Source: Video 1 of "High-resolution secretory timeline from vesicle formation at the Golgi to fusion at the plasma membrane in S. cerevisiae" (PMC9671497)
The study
The authors use fast live-cell spinning-disk confocal microscopy of budding yeast to time when proteins of late secretion join and leave secretory vesicles.

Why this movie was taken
It is a typical example of the fast 3D imaging used to follow single vesicles in mid-sized diploid buds. One untreated diploid cell carries one endogenously GFP-tagged copy of Sec4 and one untagged copy. Sec4 is the Rab protein on secretory vesicles; GFP-Sec4 is shown in grey. Single panel, 3D view with x, y, z axes; the volume is about 1.5 µm deep, at the side of the cell nearest the coverslip. Six planes (25 ms each, stage moving continuously) give one stack every 176 ms, for about 26 s; a clock and timepoint number are printed in at least some frames. Playback is stated as 2x, but the file has more distinct frames than the 150 timepoints, so pauses or view changes are possible. Green arrows are added by the authors to mark events. No scale bar is given.

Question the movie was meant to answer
Can individual vesicles be followed at the cell surface, and how does their GFP-Sec4 signal behave over time?

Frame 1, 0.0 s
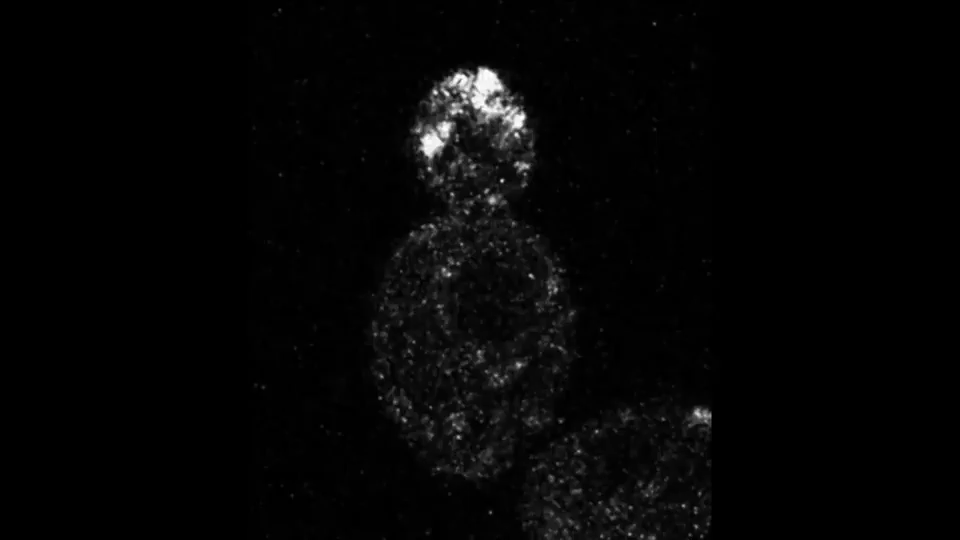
This diploid budding yeast is polarising secretion into its bud, which needs new membrane and wall-building enzymes to grow. From other work, vesicles leaving the late Golgi recruit the Rab GTPase Sec4. Once activated by its exchange factor Sec2, Sec4 helps engage the myosin-V Myo2, which carries vesicles along actin cables through the neck, and then the exocyst, which tethers them to the plasma membrane before SNARE-driven fusion. GFP-Sec4 therefore marks vesicles from late transport to fusion, and its loss from a stationary spot could report the end of a vesicle's life. Fast stacks of the coverslip-side cortex should let single vesicles be timed from arrival to disappearance.

Now, delivery is well established: GFP-Sec4 is far denser in the bud than in the mother, with the strongest accumulations at the tip and along the flanks. These patches are probably many crowded vesicles, too close together to separate, whereas the sparser bud regions hold resolvable puncta. Puncta at the neck fit vesicles in transit, though one frame cannot show direction. The mother holds faint, scattered signal, perhaps isolated vesicles plus a diffuse Sec4 pool, around a darker area that is probably an organelle excluding Sec4, such as the vacuole. No tethering or fusion can be judged yet.

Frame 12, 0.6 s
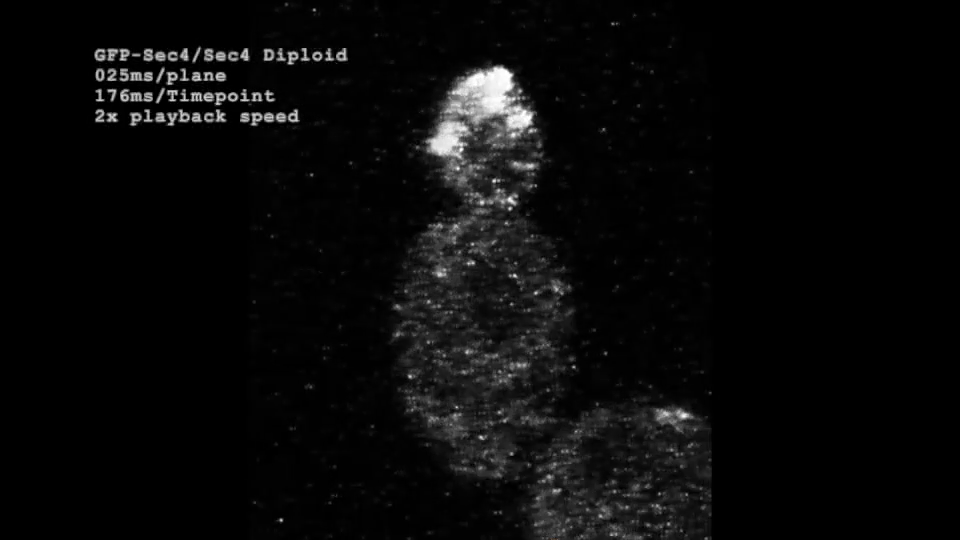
The cell shows no resolvable secretory event here: the rendered volume is being turned, so the bud and mother narrow together and the puncta shift as a set. The merging of the tip signal and the brightening of the bud are therefore not evidence of new vesicles arriving. Puncta drawn into streaks reflect coarser resolution in depth, not vesicles travelling along actin cables.

The oblique view does support the polarised layout. The tip and flank accumulations of GFP-Sec4 remain the densest in the cell, and the flank patch now sits at the bud's outline, which fits a pool of vesicles held near the cortex, probably awaiting or undergoing tethering. The neck keeps its puncta. The mother's dark area becomes partly veiled by sparse signal, suggesting that Sec4-bearing structures or diffuse Sec4 lie at other depths around the presumed organelle. Vesicle lifetimes cannot be read until the view settles and time advances.

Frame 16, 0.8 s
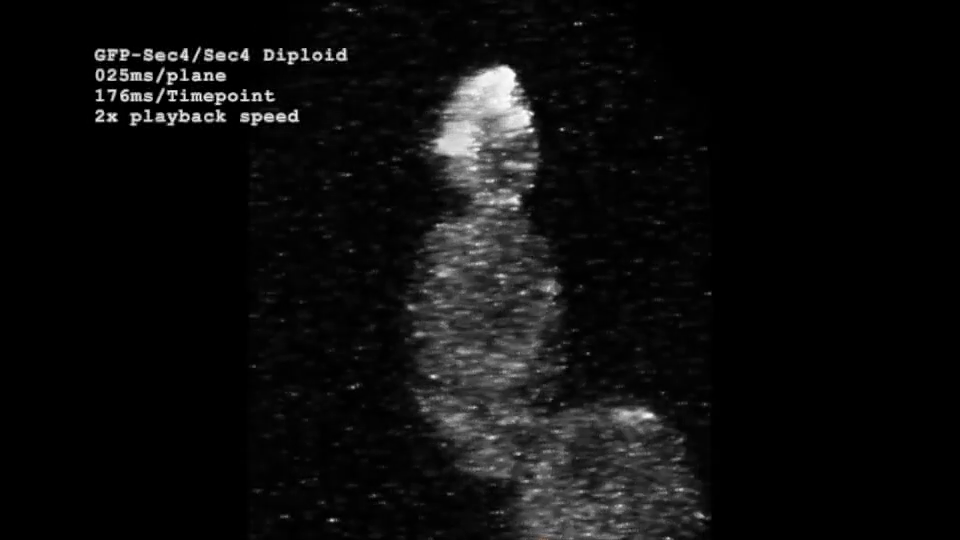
The secretory system shows no identifiable new event: the same GFP-Sec4 accumulations persist at the bud tip, flanks and neck while the volume keeps turning. The mother's apparent brightening is not Sec4 recruitment, since the oblique line of sight passes through more signal, which now almost hides the darker area presumed to be an organelle.

The neighbouring cell adds something useful. It holds one compact GFP-Sec4 patch that stays at its edge as the view changes, so the patch is probably cortical. That fits vesicles gathered at a polarised growth site, perhaps an emerging bud; in other work, Cdc42 directs actin cables and exocyst to such sites. No bud outline is clear here, so its stage is uncertain. The mother also keeps a small peripheral spot, which could be a vesicle cluster or another Sec4-bearing membrane. Persistence through the rotation supports real structures rather than noise, but says nothing about tethering time or fusion.

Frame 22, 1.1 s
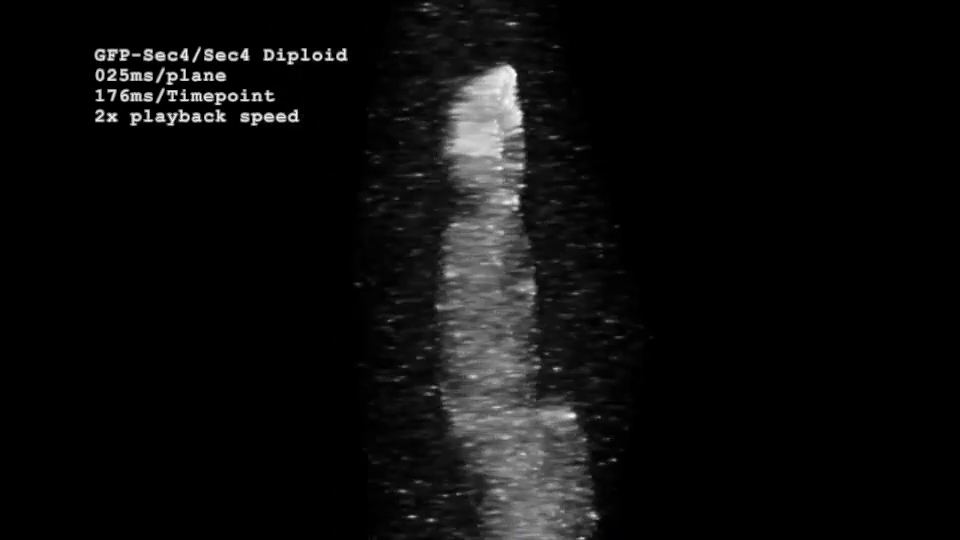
The secretory system again shows no new event. The bud, neck and mother narrow together as the view turns nearly edge-on, so the mother's more even, brighter GFP-Sec4 signal reflects a longer line of sight, not recruitment, and the presumed organelle is now hidden.

The bud still holds far more GFP-Sec4 than the mother along nearly its whole imaged depth, so its polarity is not just a surface effect. The flank accumulation becomes a broad band, consistent with vesicles crowded at several depths, though axial blur stretches it too. The neighbour's patch stays at that cell's edge, still fitting a cortical growth site.

One correction: if this is a single timepoint being rotated, as seems likely, noise would persist too, so persistence alone does not show that the spots are real.

The imaged slice is thin, so a vesicle moving deeper could later mimic the loss of Sec4 at fusion.

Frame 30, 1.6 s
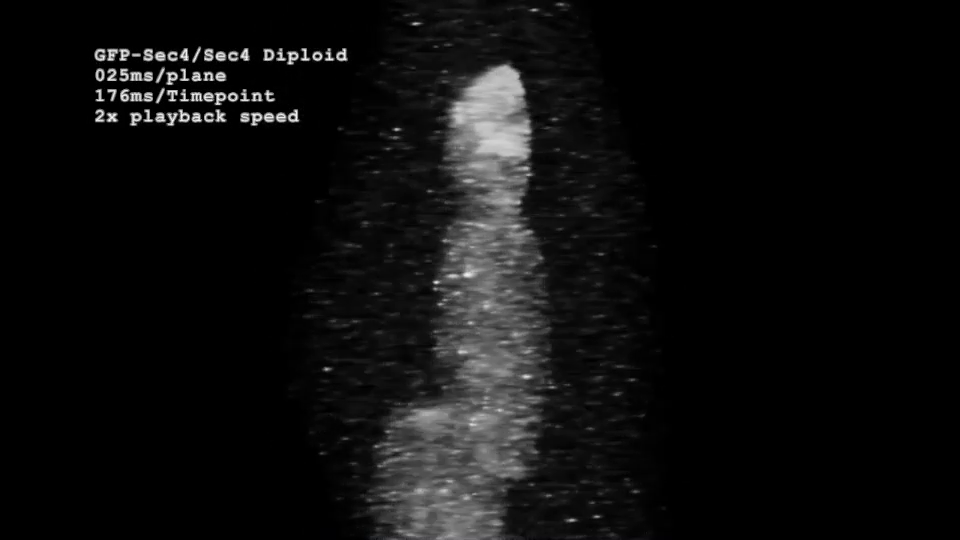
The secretory system shows no new event. The view passes through edge-on and opens from the opposite side, so the neighbour's change of side relative to the mother is rotation, not cell movement.

Edge-on, the bud still carries dense GFP-Sec4 through the whole imaged depth, and the signal drops steeply toward the neck. This strengthens the case that vesicles are concentrated throughout this slice of the bud. The tip is slanted, reaching further at one face of the slice, as expected if a domed bud widens away from the coverslip. The neighbour's compact spot lay at one face edge-on and now looks broader and softer from behind, so its Sec4 cluster is probably near that face.

One caution on earlier notes: specks outside the cells resemble many in the mother, so those faint spots may be noise rather than vesicles.

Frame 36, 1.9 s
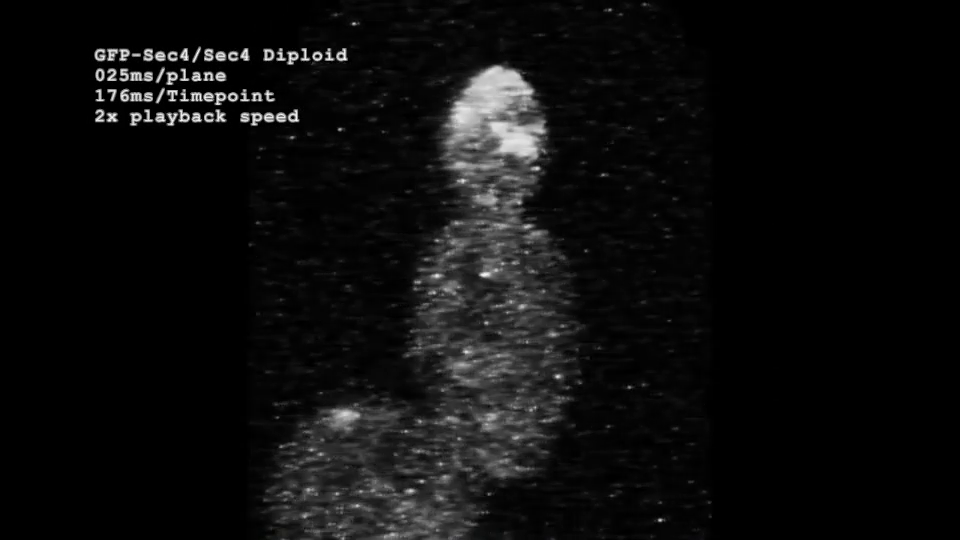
The secretory system again shows no identifiable new event. Bud, mother and neighbour widen together as the view opens, so the mother's fading GFP-Sec4 haze reflects a shorter line of sight, not Sec4 leaving membranes.

From this side, the bud's dense signal separates into a cap at the tip, which continues down one flank, and a distinct patch on the opposite flank, with dimmer cytoplasm between them. Vesicles therefore seem to gather in several cortical zones rather than fill the bud evenly, probably where actin cables deliver them and exocyst tethers them. A weaker gradient runs toward the neck. In the mother, a dim region reappears beside a bright spot, which fits an organelle that excludes Sec4, though sparse signal could also leave such a gap.

One correction: the neighbour's patch is compact again at its cell's edge, so its earlier softness was mostly depth blur and says little about which face it lies near.

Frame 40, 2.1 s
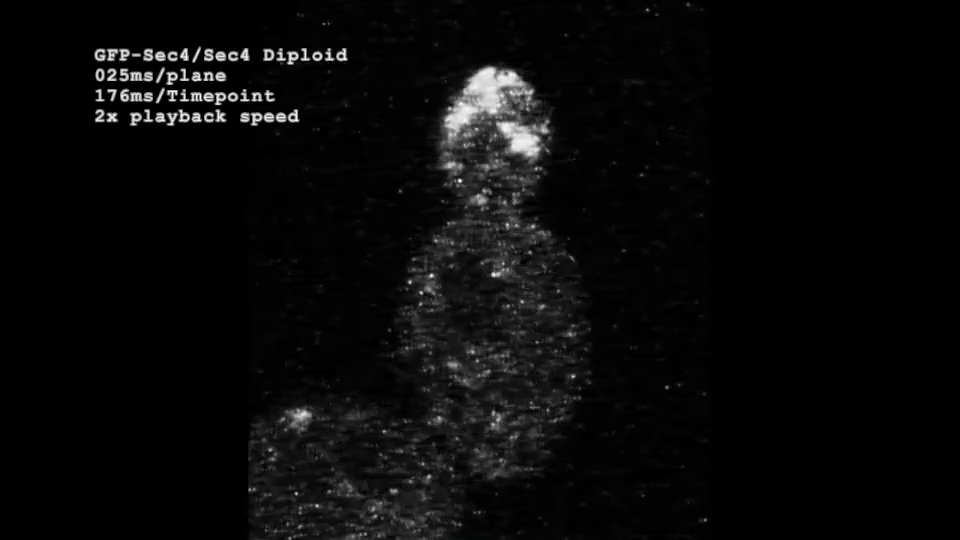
The secretory system shows no new delivery or fusion. The view turns almost face-on, and GFP-Sec4 dims across bud, mother and neighbour together, which fits a shorter path through the slice rather than Sec4 leaving membranes.

With less overlap, the bud's polarity looks patchy: the cap at the tip runs down one flank, a separate patch sits near the opposite flank, and the cytoplasm between them is clearly dimmer, with fine puncta. Vesicles are probably concentrated at a few cortical delivery sites, so the uniform filling suggested by the edge-on view was partly these zones overlapping. A small cluster remains at the neck, possibly vesicles in transit.

The mother's dim area reopens with a bright spot at its margin, strengthening the case for an organelle excluding Sec4. The neighbour's patch now looks like a loose group of small spots, more consistent with several vesicles than one large compartment.

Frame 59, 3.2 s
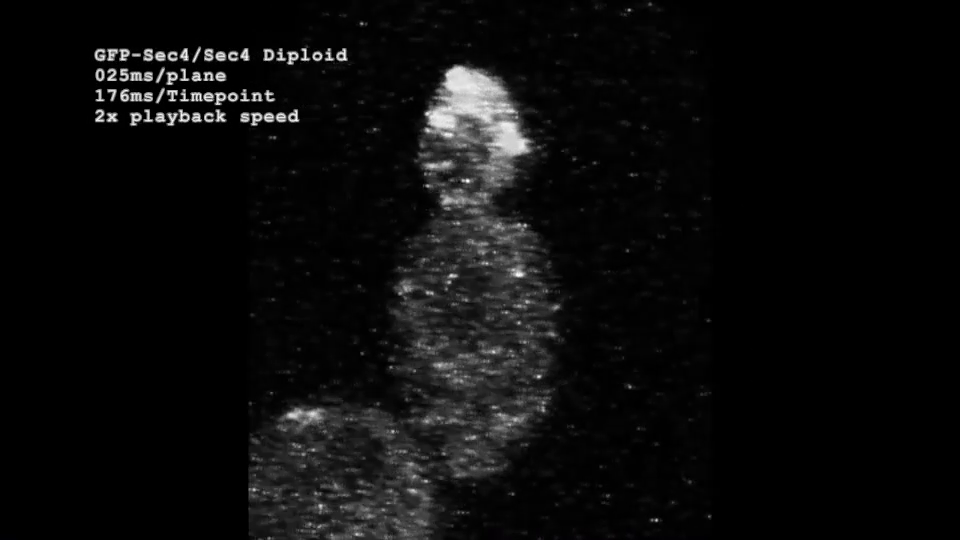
The secretory system shows no new delivery or fusion. The view swings through face-on and tilts away again, so the late merging of the tip and flank signals and the brightening mother are overlap, not Sec4 recruitment. The neck cluster, the mother's bright spot and the bud patches keep their arrangement; free vesicles would be expected to jiggle or travel, so this is still probably one timepoint being rotated.

The face-on pass, with the least depth overlap, gave the clearest layout so far. GFP-Sec4 forms a dense tip patch and a patch on each flank around a much dimmer bud centre, consistent with vesicles held near cortical delivery sites. This corrects my earlier continuous cap: the flank arm is a partly separate cluster joined to the tip by weaker signal.

The mother's dim region appeared rounded and lay toward the neck. It could therefore be the nucleus, often positioned there before division, as well as the vacuole.

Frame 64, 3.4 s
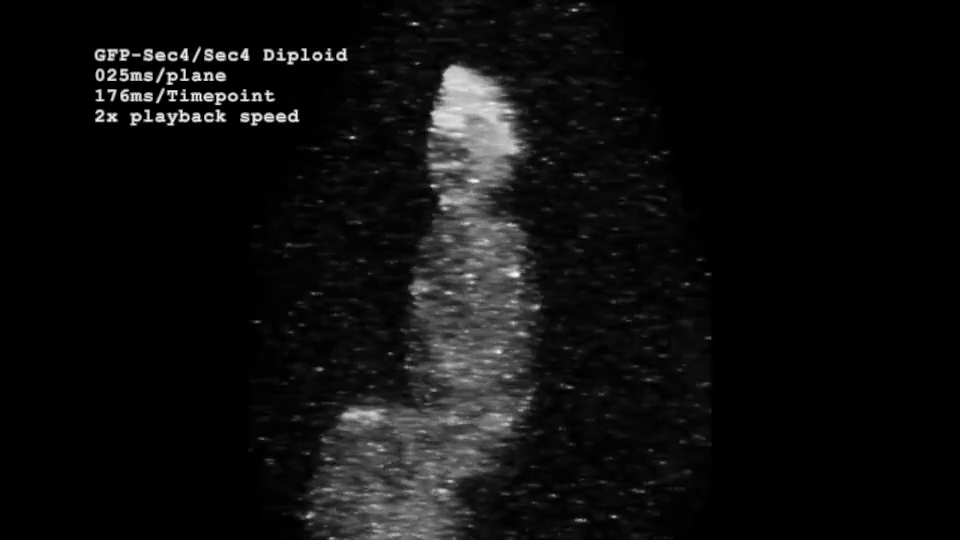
The secretory system shows no new delivery or fusion. The view is tilting toward edge-on, so the mother's rising GFP-Sec4 signal and the closing of its dim region reflect overlap through the slice, not Sec4 binding to membranes.

The tilt does help separate likely vesicle pools from weaker candidates. The bud's flank patch, sharp when seen face-on, spreads into a broad band that joins the tip signal, as expected for vesicles crowded across several depths of the cortex, plus axial blur. The neighbour's patch also keeps its width while that cell narrows, so it too probably spans more than one plane, supporting a genuine vesicle cluster at a growth site.

By contrast, the mother's bright spot stays point-like. A real vesicle should blur over neighbouring planes and stretch in this view, so my earlier reading of that spot as a vesicle cluster or Sec4-bearing membrane is weakened; it may be noise confined to one plane.

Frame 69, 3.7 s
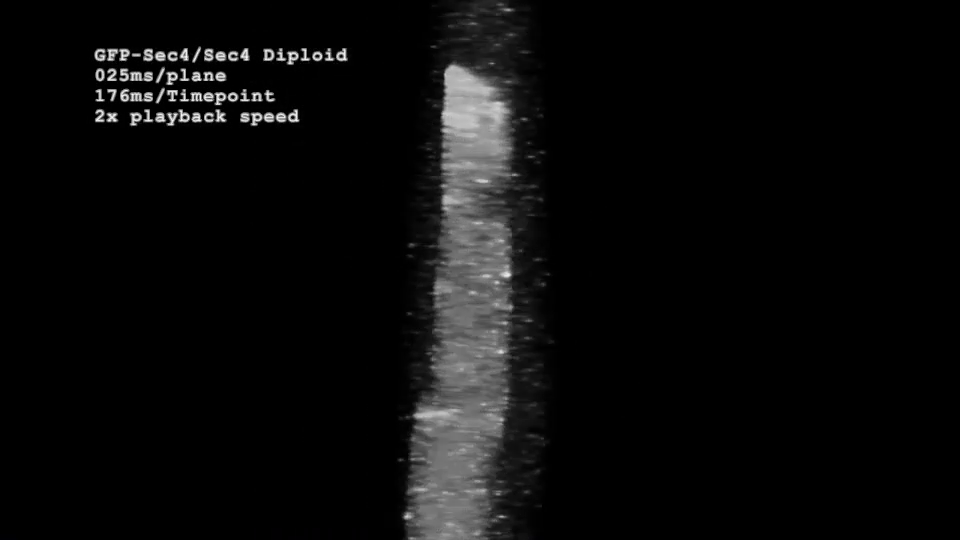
The secretory system shows no new delivery or fusion. The view turns nearly edge-on, so bud, mother and neighbour narrow together, and the mother's smoother, brighter GFP-Sec4 signal is overlap rather than recruitment.

The bud again keeps dense Sec4 through the slice near its slanted tip, with a decline toward the neck. The neighbour's patch becomes a thin streak running inward from one face through roughly half the imaged depth. It is therefore tightly confined along the cell axis and probably lies nearer that face, as expected if vesicles gather at a small cortical site. However, even one vesicle blurs in depth, so its constant width supports a real object but not, as I suggested, a multi-vesicle cluster.

The mother's point-like spot sits at the opposite face of the slice. A real vesicle there would have its blur cut off, so it may be either noise or a partly imaged vesicle, and my last argument against it was too strong.

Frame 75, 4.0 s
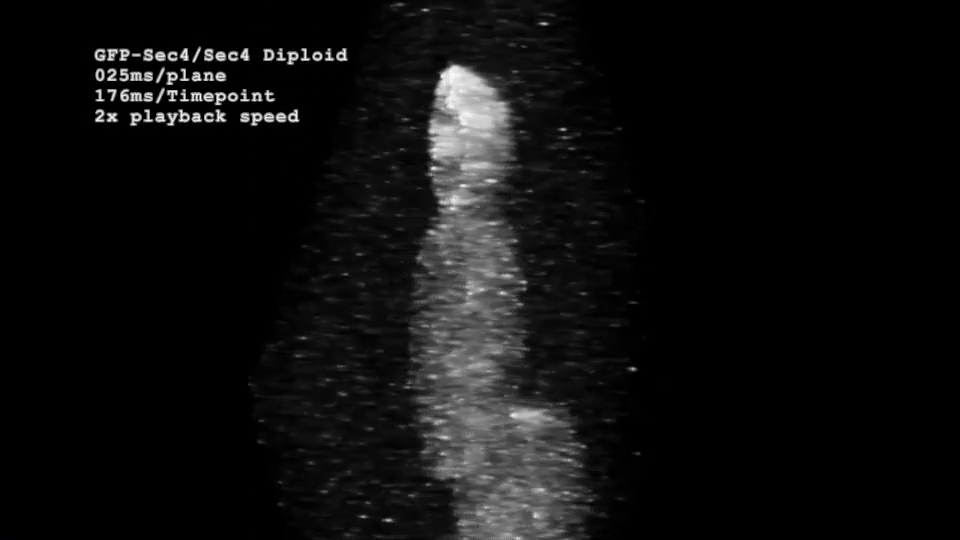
The secretory system shows no new delivery or fusion. The view passes through edge-on and opens on the other side, so the mother's GFP-Sec4 thins as the line of sight shortens, and the neighbour's shift is rotation.

The bud's dense tip signal, merged when edge-on, now parts into a narrow arm running from the tip along one flank and a broader band on the other side, with a dim cleft between them. This supports separate vesicle pools near the cortex, probably at different actin-cable delivery and tethering zones, rather than one uniformly filled tip. A few puncta remain at the neck.

The neighbour's patch keeps a similar streak length while its cell widens, as expected for a small cortical cluster, or even one vesicle, blurred in depth. The mother's point-like spot can no longer be picked out confidently; overlap could hide it, so its loss is not evidence of fusion.

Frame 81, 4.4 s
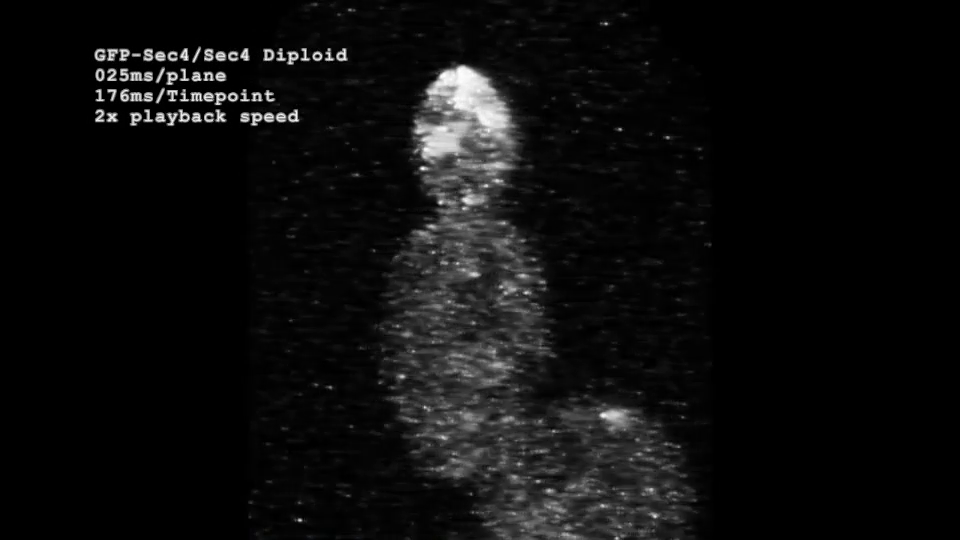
The secretory system shows no new delivery or fusion. The view keeps opening from edge-on, so GFP-Sec4 thins steadily and together across mother and neighbour as the line of sight shortens, with no sign of Sec4 leaving membranes.

With less overlap, the bud's vesicle pools separate again: dense signal runs from the tip down one flank, a distinct patch lies on the opposite flank, and the cytoplasm between them and toward the neck is dimmer. This fits vesicles held at a few cortical zones, probably where exocyst tethers them. My 4.0 s description of a narrow arm and a broader band was partly overlap: the broad band now reads as the arm joined to the tip. A small cluster remains at the neck.

In the mother, the dim region near the neck reopens with a bright spot at its margin, probably the one lost from view earlier, which supports overlap rather than fusion. The neighbour's patch shortens from a streak to a compact spot, as expected for a small cortical cluster blurred in depth.

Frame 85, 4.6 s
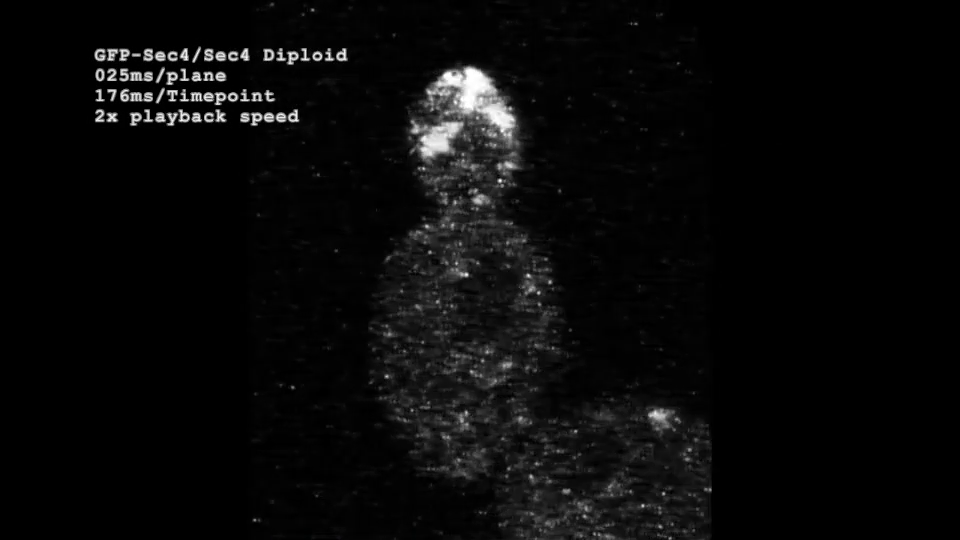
The secretory system shows no new delivery or fusion. The view keeps opening toward face-on, and GFP-Sec4 dims together across mother, neighbour and bud interior as the line of sight shortens, so this is not Sec4 leaving membranes.

The bud's vesicle pools separate further: a tip patch, a partly distinct cluster down one flank, and a patch on the opposite flank that slants inward from the bud's outline. That inward part need not be cytoplasmic. The slice includes the coverslip-side surface, so vesicles there could be tethered to membrane seen face-on. The small neck cluster persists, with no sign of direction.

The neighbour's patch now looks irregular and wider than the isolated puncta, with fine spots inside it. This makes the single-vesicle reading I allowed at 3.7 and 4.0 s less likely and favours several vesicles at a small cortical site, though noise may add to the fine texture. The mother's dim region keeps its marginal bright spot.

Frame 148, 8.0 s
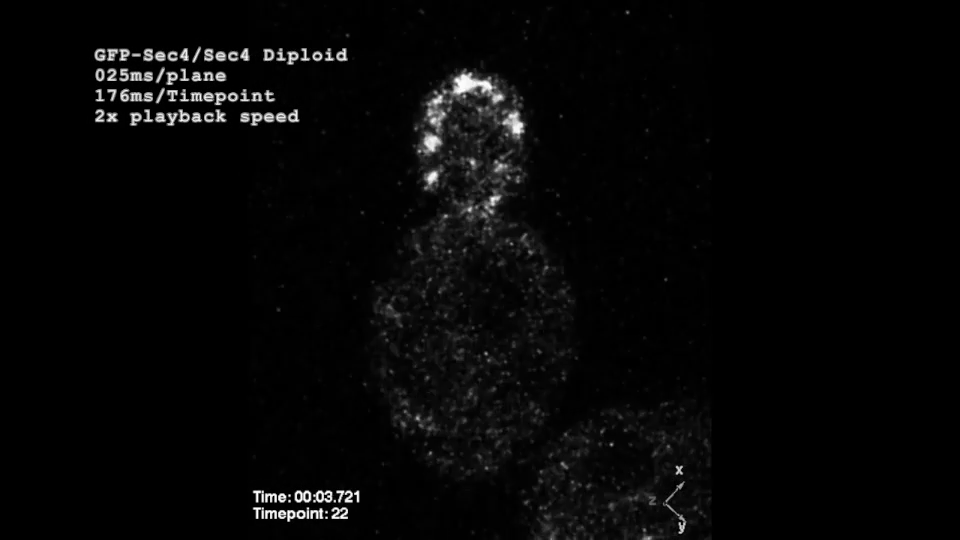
The secretory system is now running in real time. The clock covers 0.02 to 3.72 s with the view settled, so changes in GFP-Sec4 can reflect vesicle behaviour. The bud keeps its cortical delivery zones but continually remodels them. One flank patch draws up against the outline by 0.9 s, stretches along it by 1.6 s, breaks into smaller clusters by 2.3 s, and later appears as separate spots nearer the neck. The tip cluster also loosens, then condenses at the apex. Vesicles are probably jostling, arriving, tethering and leaving the slice, but individual fates cannot be followed in these crowds.

On the bud side of the neck, Sec4 signal stays at nearly one place throughout, fluctuating and sharpening from about 2.1 s. Cargo therefore seems to be held there, though successive vesicles could share the spot. The mother's dim region stays rounded for about 3 s, supporting a Sec4-excluding organelle.

The neighbour's patch, at the imaged border, loses most of its signal within 0.4 s, flickers back weakly until about 2 s, and is gone by 3 s. Movement out of the volume could explain this as well as fusion, so a stable growth site there is no longer secure.

